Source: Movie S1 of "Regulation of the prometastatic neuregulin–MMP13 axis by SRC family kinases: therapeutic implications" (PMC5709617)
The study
The authors work with human breast cancer cell lines, mainly MCF7. They add the growth factor neuregulin (NRG), which activates HER receptors, and test how the tyrosine kinase inhibitor dasatinib affects signalling, production of the metalloproteinase MMP13, and cell behaviour.

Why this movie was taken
It is one of four wound healing movies (with or without NRG, with or without dasatinib). This one is the condition with neither NRG nor dasatinib. MCF7 cells were grown to a confluent monolayer and scratched with a pipette tip to make a cell-free strip. Inverted microscope, transmitted light, greyscale; no fluorescent marker is described. Single panel, 19 frames. The methods give one image every 2 h, for 48 h at most; no clock is visible in the two frames supplied, so the total time is unsure. No scale bar is visible. Whether these cells were serum-starved or received the DMSO vehicle is not stated specifically for this movie.

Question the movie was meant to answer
Without added NRG or drug, what do the cells at the wound edges do, and does the area of the gap change over time?

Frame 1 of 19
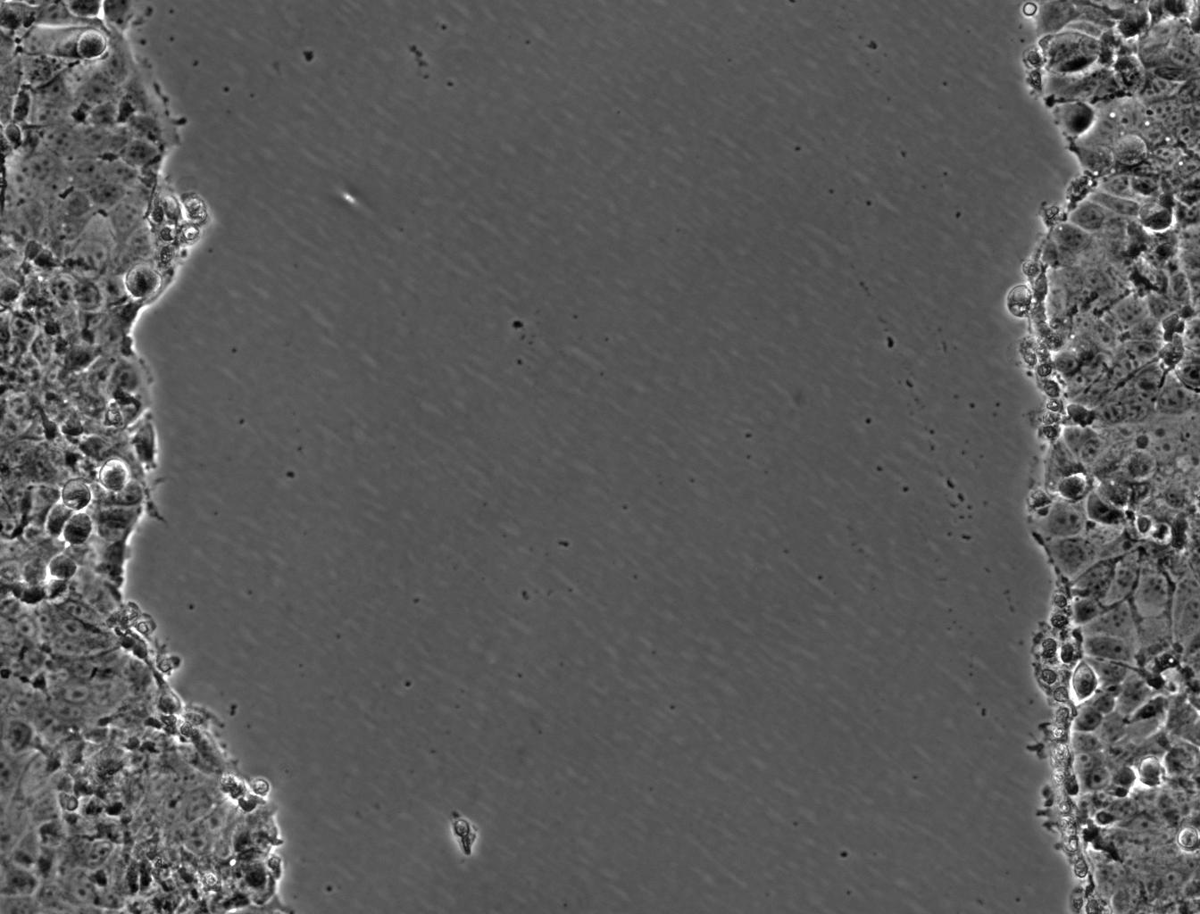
MCF7 cells are luminal breast cancer cells that have kept an epithelial habit: in other work, E-cadherin junctions tie neighbours into a sheet, and when an edge is freed the border cells can extend Rac-driven lamellipodia, grip the substrate through integrins and pull followers along. NRG is known to strengthen this drive by binding HER3 or HER4, which pair with HER2 and signal through PI3K/AKT and ERK; Src-family kinases, which dasatinib inhibits, help turn over adhesions. Here neither is added, so the experiment asks how much edge movement the cells sustain on their basal signalling alone. Proliferation could also help fill the gap, so closure would not measure migration by itself.

The monolayer now looks freshly wounded and not yet reorganised for migration. Two cohesive sheets of closely apposed, polygonal cells face each other across a wide gap that is empty apart from debris and one small isolated cell or fragment. Small rounded cells and remnants line much of the right margin and parts of the left, probably cells crushed or peeled back by the tip, and few border cells show broad, flat protrusions into the gap. The scattered round, refractile cells within the sheets could be mitotic, dying or loosely attached; one frame cannot tell which.

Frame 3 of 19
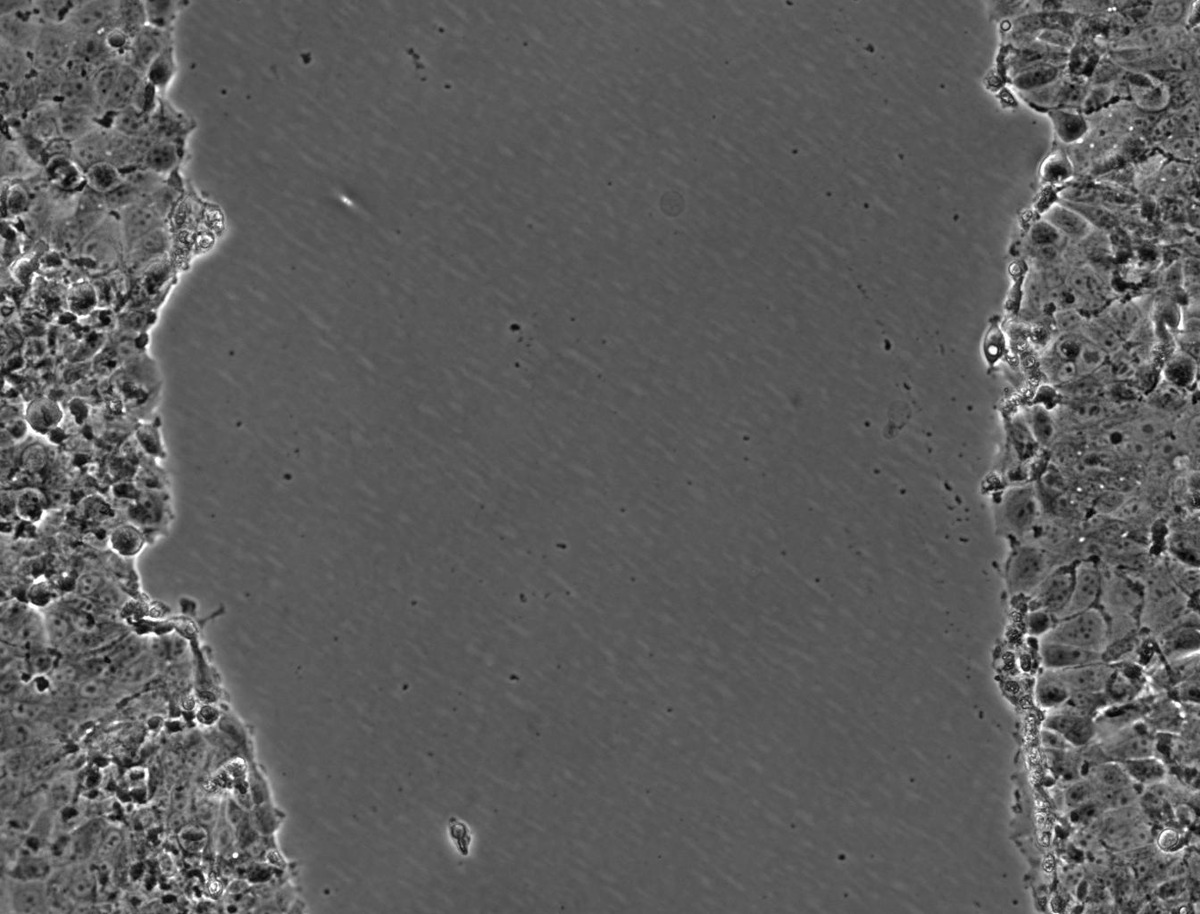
Both sheets are now creeping into the gap, so MCF7 cells have enough basal signalling to move without added NRG or drug. The gap has narrowed by roughly 7%, over about 4 h if the 2 h interval holds, with the right front advancing nearly twice as far as the left. Debris in the gap stays put, so this is not stage drift. The right front advances in both intervals, and recognisable cells a few rows behind it shift almost as far while keeping their neighbours. The cells are therefore travelling as a junction-linked sheet rather than just flattening at the border.

No broad lamellipodia or single-cell escapes are obvious, though two small fan-like projections have appeared in the notch of the left front. Traction from small basal protrusions probably pulls the sheet, perhaps with pressure from crowded cells behind. The right front carries its crust of rounded remnants forward, so these do not block the cells beneath or behind.

The sheets are also dividing. Low on the left border a cell appears as a cleaved pair inside one bright outline in the middle frame, and flat cells occupy its place one frame later, most likely cytokinesis and respreading. Close behind, another cell has now rounded up with a dark bar across it, like a metaphase plate. The isolated body in the gap neither spreads nor crawls, so it is probably a non-viable fragment.

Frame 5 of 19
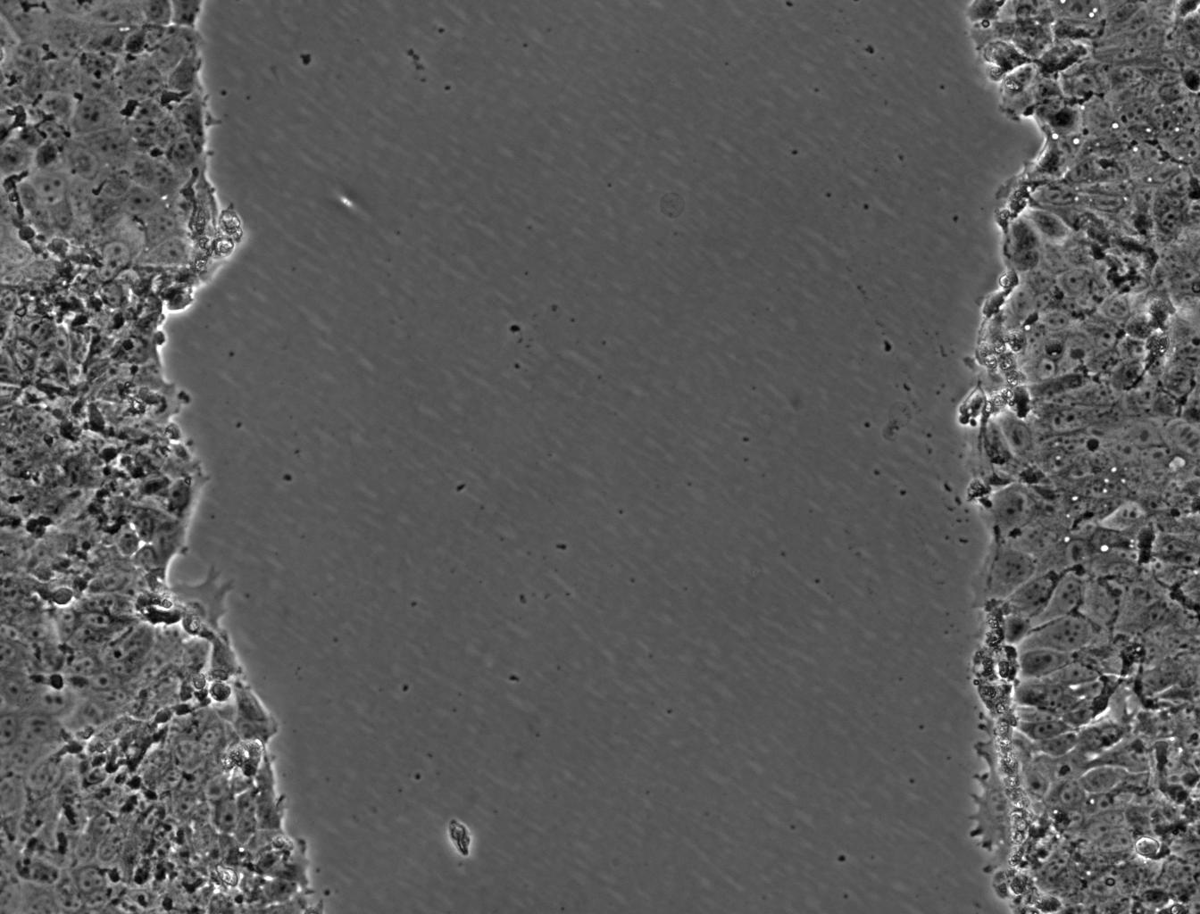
Both sheets keep moving inward, only slightly slower than before, and border cells now push out flat lamellae, so cells at the front are visibly part of the drive. The gap narrows by roughly another 6%, in uneven steps along each margin, and the two fronts now contribute about equally. In the notch of the left front, a small projection becomes a spiky, branched lamella over two frames. Low on the right, a thin scalloped apron extends beyond the crust of remnants. Such lamellae are probably built by Rac- and Arp2/3-driven actin, with integrins gripping the substrate.

Polygonal cells behind the right front shift inward in formation, which still fits traction passed through junctions. No cell breaks away.

In the left sheet, a tightly apposed pair of round cells appears midway and is no longer distinct by now. This again fits cytokinesis followed by respreading, so proliferation may be adding cells, though its share of closure cannot be measured.

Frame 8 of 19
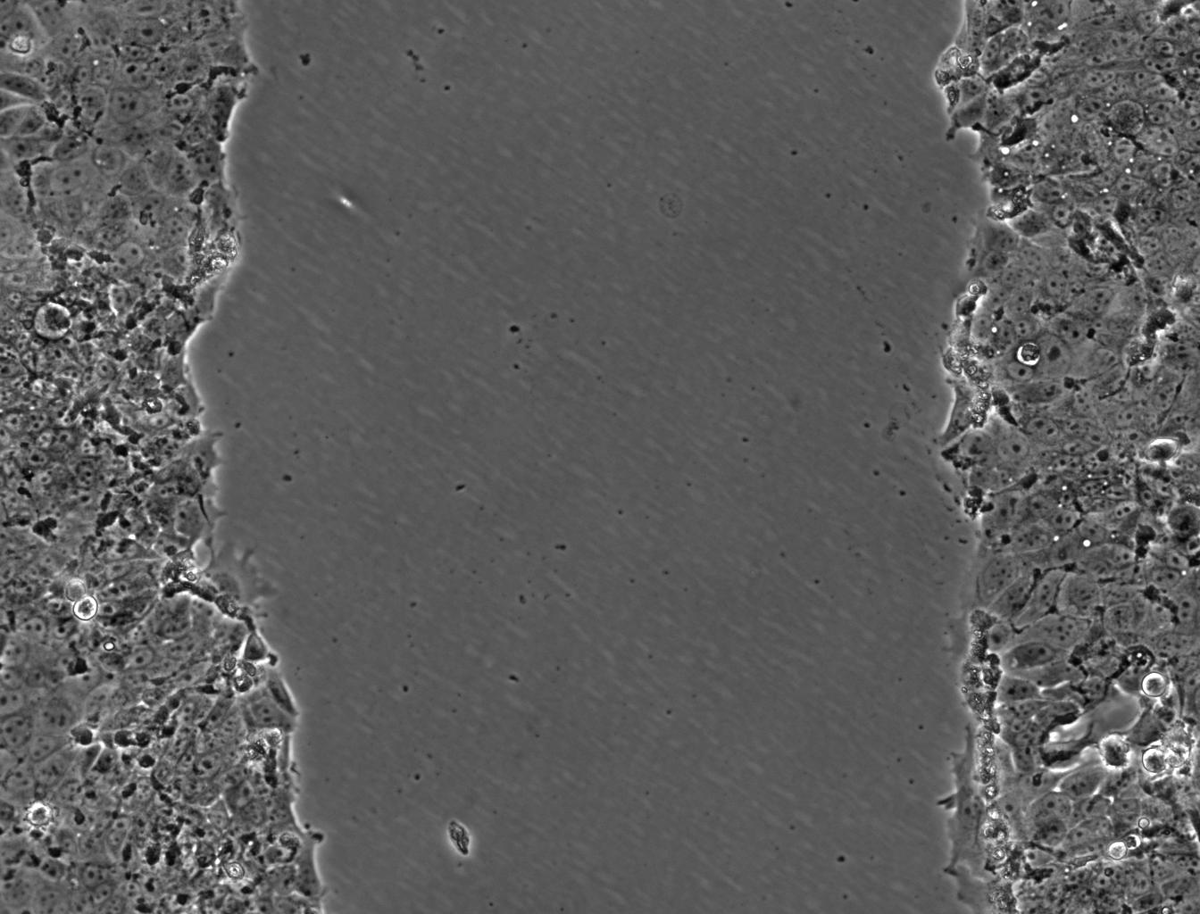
Both fronts keep advancing on basal signalling, but the drive is fading: the gap narrows by roughly another 7% over three intervals, about 2% of the original gap per interval against nearly 3% just before. Advance is uneven: the deep notch high in the right front fills fastest, mostly in the first interval, while the upper left bulge hardly moves as its neighbours catch up, straightening the edges. In other epithelia, edges that protrude into a gap likewise stall until neighbouring recesses reach their level, and actomyosin cables help draw the recesses forward (PMC4510701). No cable can be seen here. Border cells also keep crawling. The low right apron widens beyond the remnants, and new lamellae spread higher on that front.

A few rows behind the right front, small slits between cells widen into a smooth-edged hole, with rounded cells gathering beside it. Traction from the advancing front may have pulled weakened junctions apart, or cells may have rounded up through death or mitosis. More cells round up in both sheets, but which are dividing remains unclear.

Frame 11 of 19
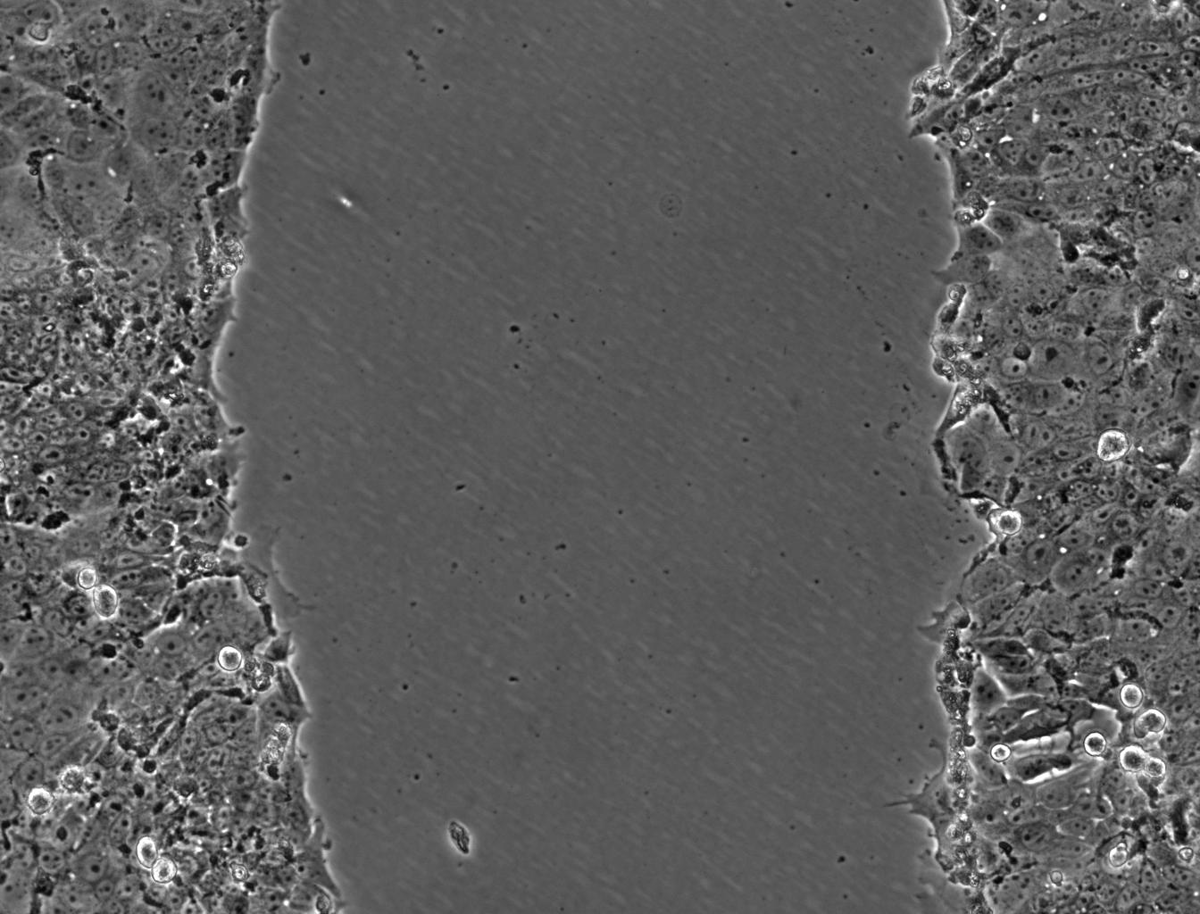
Both fronts keep closing the gap on basal signalling, now more slowly, at about 1.6% of the original gap per interval, so it narrows by roughly another 6% over three intervals. The upper left bulge still barely moves, about a third as far as the left front as a whole, so the rest of that edge continues to draw level with it. Low on the right, a border cell turns its forked protrusion into a long, tapered spike, and high on that front elongated cells line up behind another point. This resembles leader-like traction, but neither cell breaks away.

Attachment is not uniform. Midway down the right front, a cell rounds up at the border by the last frame and the edge locally falls back, so advance and retreat coexist.

Cells around the hole stretch across it toward the front, dividing it into slits, which suggests they are under tension and partly resealing it. Several round cells beside it persist for about 6 h at 2 h spacing, longer than ordinary mitosis, favouring death, arrest or loose attachment. Midway down the left sheet, a touching pair of round cells stays round throughout. A second pair appears low in that sheet, and could be a division or two cells losing their grip.

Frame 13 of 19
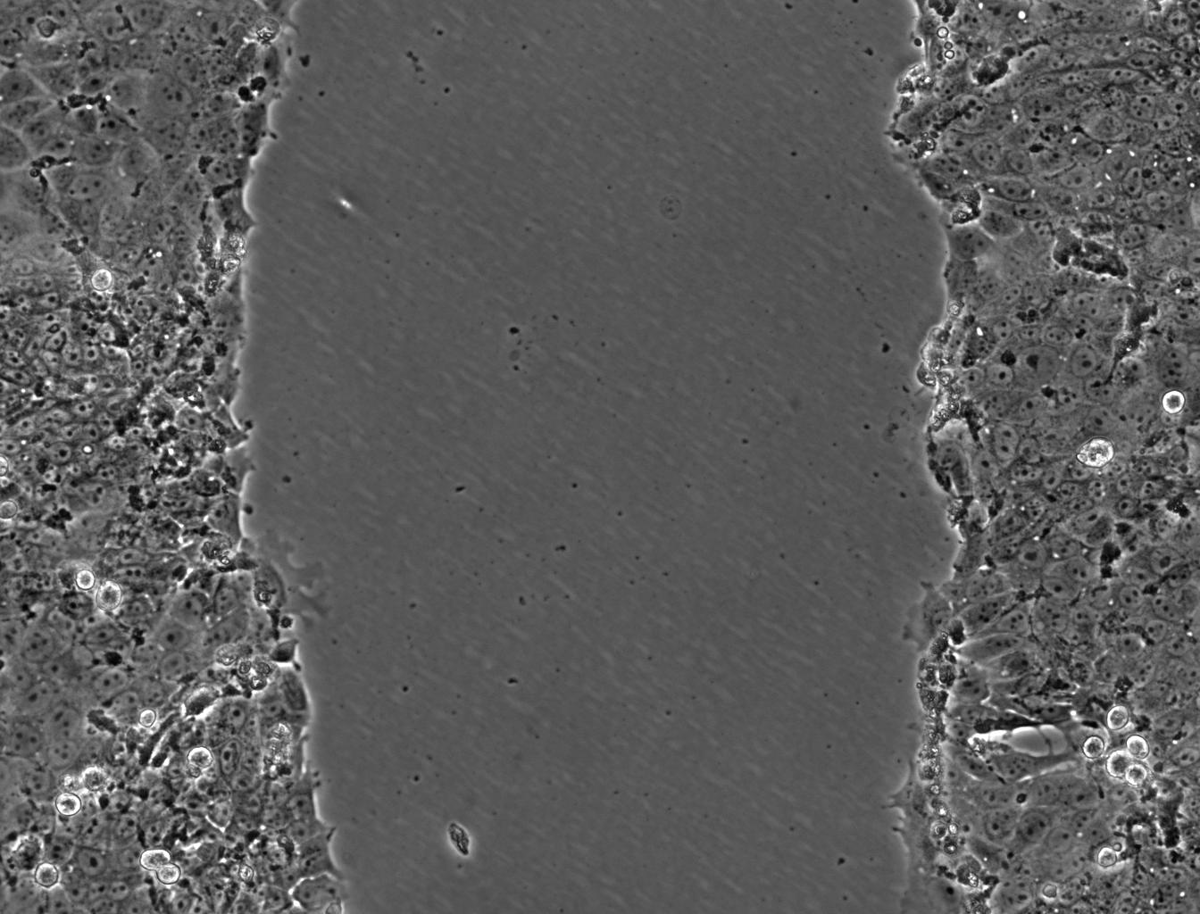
Both sheets keep closing the gap on basal signalling, narrowing it by roughly 5% over two intervals, so the slow drive persists. Much of the advance fills concavities: the left front's shallow midway bay moves in, and the right front catches up beneath its high point. The local retreat was brief. The rounded border cell is no longer distinct one frame later and neighbours reoccupy its place; whether it divided, respread or detached is unresolved.

Low on the right, the long spike shortens mainly because the front catches up with its tip, which suggests an adhesive foothold the cell pulled towards.

The hole has not resealed: its slits now form a lens-shaped opening crossed by a thin strand, and nearby cells lie stretched toward the front, fitting continued tension. The round cells beside it persist, further weakening a mitotic explanation. The touching pair low in the left sheet also stays round, which gives no support to a completed division there.

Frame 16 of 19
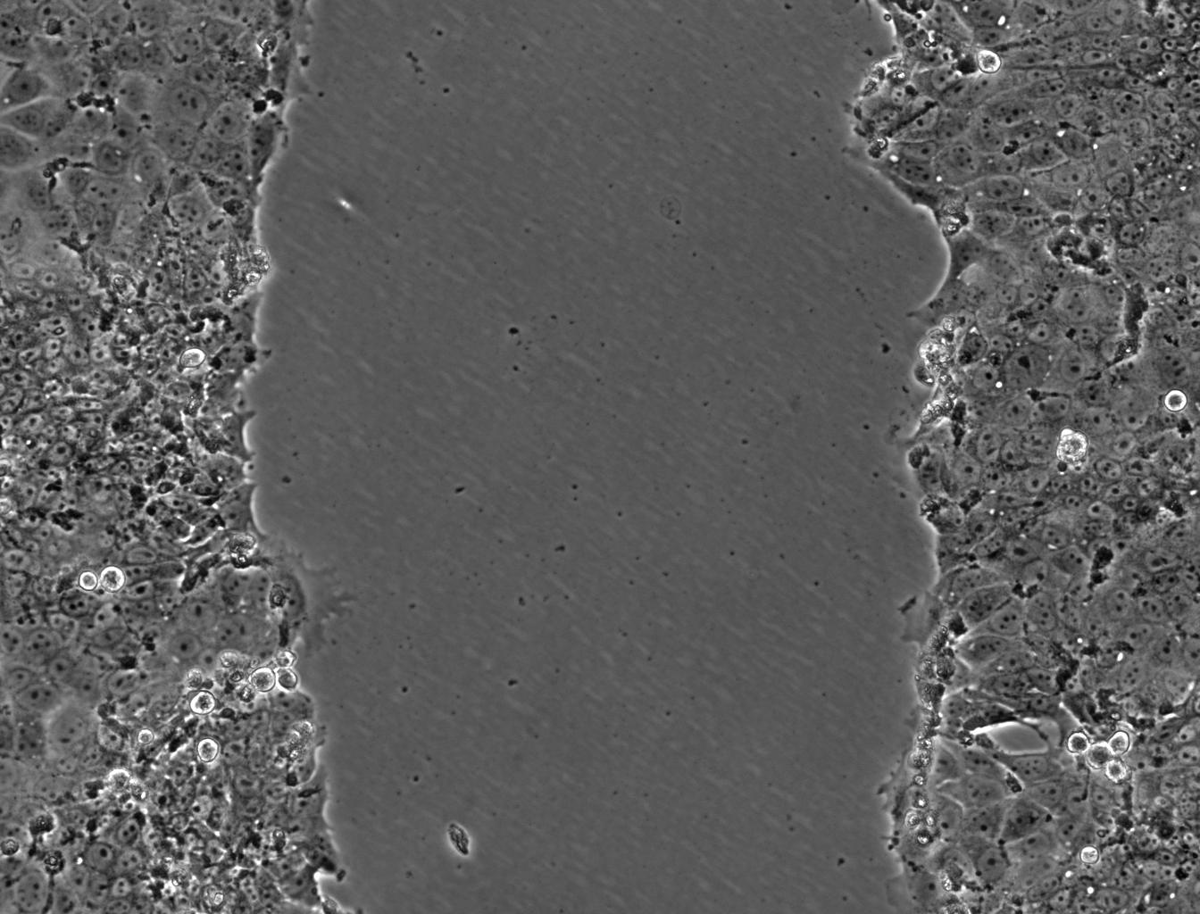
Both sheets are still closing the gap on basal signalling, by roughly another 4% over three intervals, about 1% of the original gap per interval and the slowest stretch so far, and the drive is now more unevenly shared. The high point on the right front advances most, with elongated cells aligned behind it, consistent with pull passed back through junctions. Just below, the border holds still and becomes a deep, smooth bay ending at a pointed cell, so the catching-up seen there earlier has stopped. Tension along that arc, perhaps from an actomyosin cable, is plausible, but it has not yet drawn the bay forward. The long-stalled upper left bulge starts to advance again.

Midway down the left front, the branched lamella reaches farther and the cell behind it follows about half as far, keeping ahead of the left front's average. Protrusion and displacement are therefore linked there, but not one for one.

Lower on that front, several cells round up and cluster at the border. Division, death or loosened adhesion could explain this. Beside the right sheet's hole, round cells persist. The hole stays open at much the same length, and a thin strand still closes off a small compartment at its rear.

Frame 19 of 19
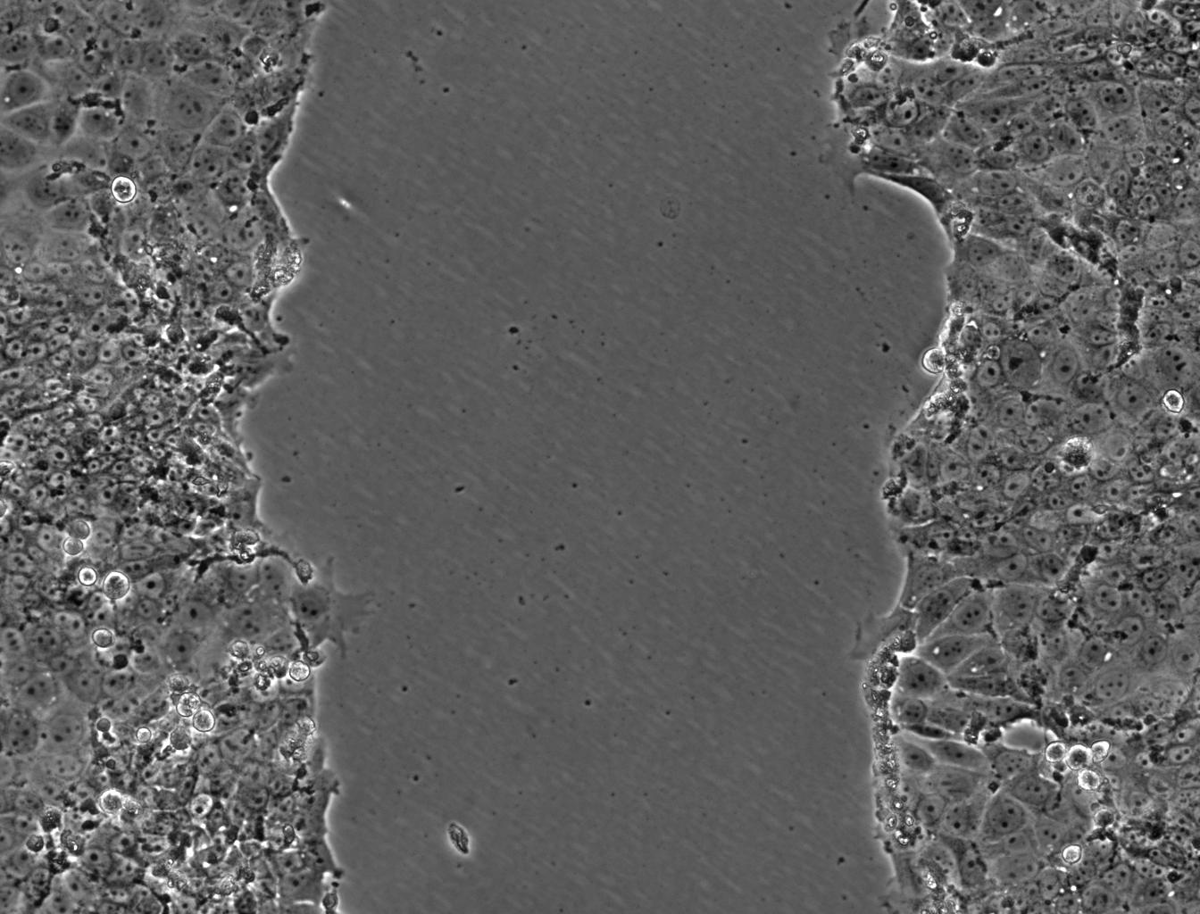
The sheets are still advancing on basal signalling, narrowing the gap by roughly another 5%, marginally faster than in the previous stretch. Overall it has lost about a third of its area, over about 36 h if the 2 h interval holds, so basal drive moves these cells but leaves the wound widely open.

The lower right front now gains most. Its first rows stretch toward the gap and advance with the crust, while the round cells by the hole shift only about half as far. That gradient fits pulling from the front more than pushing from behind. The hole nevertheless shrinks as neighbouring cells move in, and its rear compartment and strand are lost.

Higher up, the bay does not close: its lower point retracts within one frame while its upper point extends. If an actomyosin cable lies there, it is not drawing the border in.

The left front is also becoming jagged. Its upper bulge surges forward and a pointed protrusion grows just below it, with bright slits opening briefly between the stretched cells behind, while the border farther down hardly moves. Below that, the cell body now gains on its branched lamella, whose tip has nearly stopped. Deeper in that sheet, one round cell becomes a touching pair, possibly a division, though the pair remains unspread.

